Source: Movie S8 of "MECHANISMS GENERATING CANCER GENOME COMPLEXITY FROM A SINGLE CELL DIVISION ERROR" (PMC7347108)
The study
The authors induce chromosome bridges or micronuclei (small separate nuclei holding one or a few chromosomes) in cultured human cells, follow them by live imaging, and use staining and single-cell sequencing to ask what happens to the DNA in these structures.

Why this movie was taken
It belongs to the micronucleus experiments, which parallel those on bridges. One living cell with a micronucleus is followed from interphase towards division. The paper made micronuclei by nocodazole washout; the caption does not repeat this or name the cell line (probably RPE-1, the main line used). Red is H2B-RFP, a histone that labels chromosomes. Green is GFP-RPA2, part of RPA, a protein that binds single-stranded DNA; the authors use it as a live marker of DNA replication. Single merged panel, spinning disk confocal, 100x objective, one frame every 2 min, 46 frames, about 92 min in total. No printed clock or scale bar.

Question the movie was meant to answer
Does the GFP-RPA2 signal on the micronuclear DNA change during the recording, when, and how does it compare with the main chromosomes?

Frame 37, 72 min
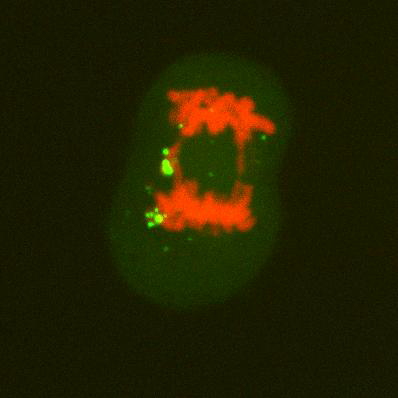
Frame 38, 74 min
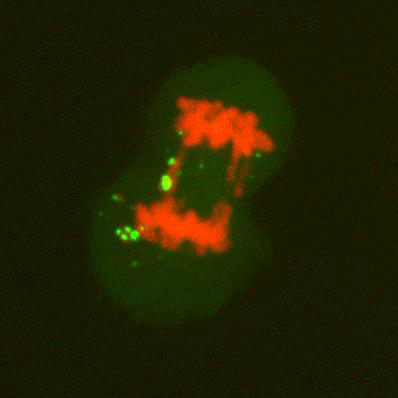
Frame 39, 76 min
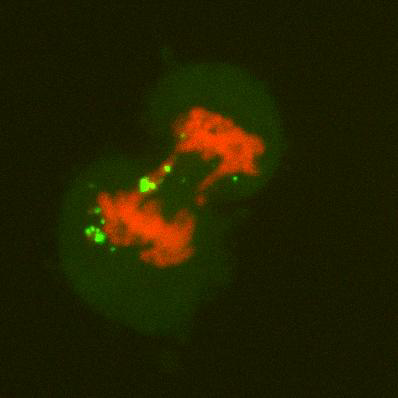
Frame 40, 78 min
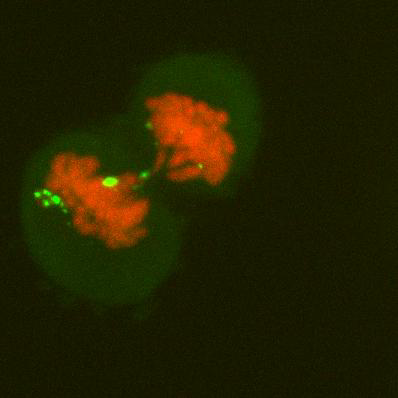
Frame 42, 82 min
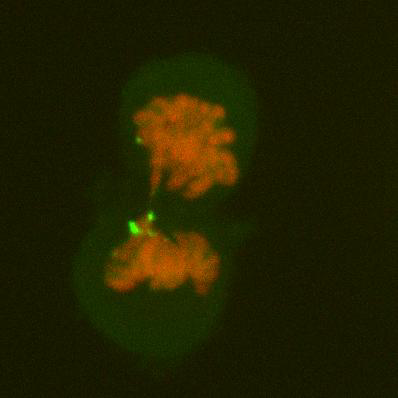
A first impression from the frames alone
A micronuclear chromosome may seed a new chromosome bridge with RPA2 at its histone-poor junction. The large RPA2 body and a smaller focus lie on the H2B strand that spans the gap at 72-76 min. As daughters part, the strand from the opposite set tapers to a thin thread at 82-86 min pointing at the small RPA2 focus, which sits on the other side where H2B is lost. This fits a bridge containing or fused to micronuclear DNA, with single-stranded DNA at its thinnest point. The study treats bridges and micronuclei as related routes to damage; here one may lead directly to the other within one mitosis. The strand on the opposite side of the spindle retracts and carries little RPA2, which is a useful internal contrast. Continuity is not visible.

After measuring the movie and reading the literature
Micronucleus DNA rides a strand between dividing nuclei
In one filmed cell, damaged DNA from a micronucleus sat on a chromosome strand between the two separating nuclei and then went almost entirely into one daughter, but nothing in the film can show whether that DNA makes the strand.

This is one cell in one movie, and the test that matters is missing: nothing labels the micronuclear sequence or total DNA in the strand. Whether the micronucleus makes a bridge here is therefore untested.

What is seen is how its DNA behaves. At 70-76 min two H2B strands cross the midzone. In 4 of 4 frames the left one carries about half of the cell's RPA2 focus signal (0.48-0.55) and the right almost none. The RPA2 body can be followed by eye back to the micronucleus. In 3 of 3 usable late frames over 90% of the signal is in the lower daughter.

As the daughters part, the upper set narrows to a wedge aimed at a small RPA2 focus on the lower side. Does a thread join them? Loose tests said yes in frames 42-44, but they included the bright edges. Restricted to the middle of the gap, the link passes in both channels in 1 of 4 frames (42), in green only in 43, and fails in 44 and 45. The authors' own H2B panel of frame 44 does show a thin thread by eye. I take the thread as probable but weak. Its absence in frame 45 does not show breakage, since the movie seems to be one plane.

RPA2 marking the point where histone is lost does not survive. Red dips around isolated foci too, and in the clean panel the focus lies at the base of the lower H2B cone, not on the thin part.

The clean panel of frame 36 shows pale chromatin under RPA2 beside a denser arm. I favour a lagging, under-condensed micronuclear chromosome carried on or beside a trailing strand (0.6). A bridge between its sister chromatids (0.22) and a primary-nucleus bridge with micronuclear DNA stuck to it (0.15) stay open.

The paper plots this cell in Fig. S16E without mentioning the strand. Its Fig. S23A legend does say that such damage can lead to more bridges in later divisions. Photoactivated micronuclear chromosomes forming anaphase bridges, lagging, or both going to one daughter were already shown (PMC6505630), and RPA on mitotic bridges is known (PMC8505897). What is left is a single live example combining the two. Movie S7 showed no RPA2 thread, in a weak test.

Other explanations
A. Micronuclear sister chromatids physically joined (incomplete replication or entanglement), a real bridge. FOR: RPA2 on the strand in 4 of 4 frames, strict link in frame 42, thread in the clean panel, precedent. AGAINST: strict link fails in frames 44 and 45 and in red in 43; RPA2 at one end only; no sequence label. About 0.22. 
B. Strand and thread belong to a primary-nucleus chromosome, with micronuclear DNA only stuck to it. FOR: the right strand is a trailing arm with almost no RPA2 in the same anaphase; dense arm beside pale chromatin. AGAINST: in photoactivated PtK1 cells missegregation of primary-nucleus chromosomes was extremely rare and limited to bridges. About 0.15; it borders on the best explanation. 
C. Chance alignment, focus or colour artefact. FOR: plane change in frame 43, red halos. AGAINST: association lasts 4 frames while the strand moves and is in the authors' separate channels. About 0.03 for the association; it does explain the apparent H2B loss around the focus.

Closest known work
NEAREST: PMC6505630 (opened). Photoactivated micronuclear chromosomes in PtK1 mostly missegregate at the next mitosis: anaphase bridges, lagging, co-segregation to one daughter, undercondensed chromatin trapped in the furrow. Same: micronuclear DNA as bridge or laggard. Differs: chromosome identified; no RPA. 
PMC8505897 (opened): RPA32 on 22.05% of CRISPR-induced mitotic bridges, a long filament at the chromatin discontinuity, mostly telophase. Differs: filament not focus, no micronucleus. 
PMC6226235 (opened): histone-free ultrafine bridges become RPA-coated. Differs: recombination intermediates. 
PMC10307639 (opened): fragments of micronuclear chromosomes cluster and go mostly to one daughter. Differs: no bridge passage found. 
PMC2851613 (opened): micronucleated HeLa cells often divide abnormally; micronuclear DNA not tracked into bridges. 
LEFT AS NEW: one live example with RPA2-marked micronuclear DNA on a midzone strand.

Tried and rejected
Red dip around the focus as histone loss: same dip rings isolated foci. Link z-scores of 9.9, 7.2, 5.8 in frames 42-44 and ridge tests as proof of continuity: rows included wedge or focus edges; in mid-gap rows only frame 42 survives in both channels. Missing thread in frame 45 as breakage: single plane. Frame 43 daughter split (0.473): out of focus. Frame 40 split: oblique hand-set line, not used. Movie S7 as a strong negative: too coarse.

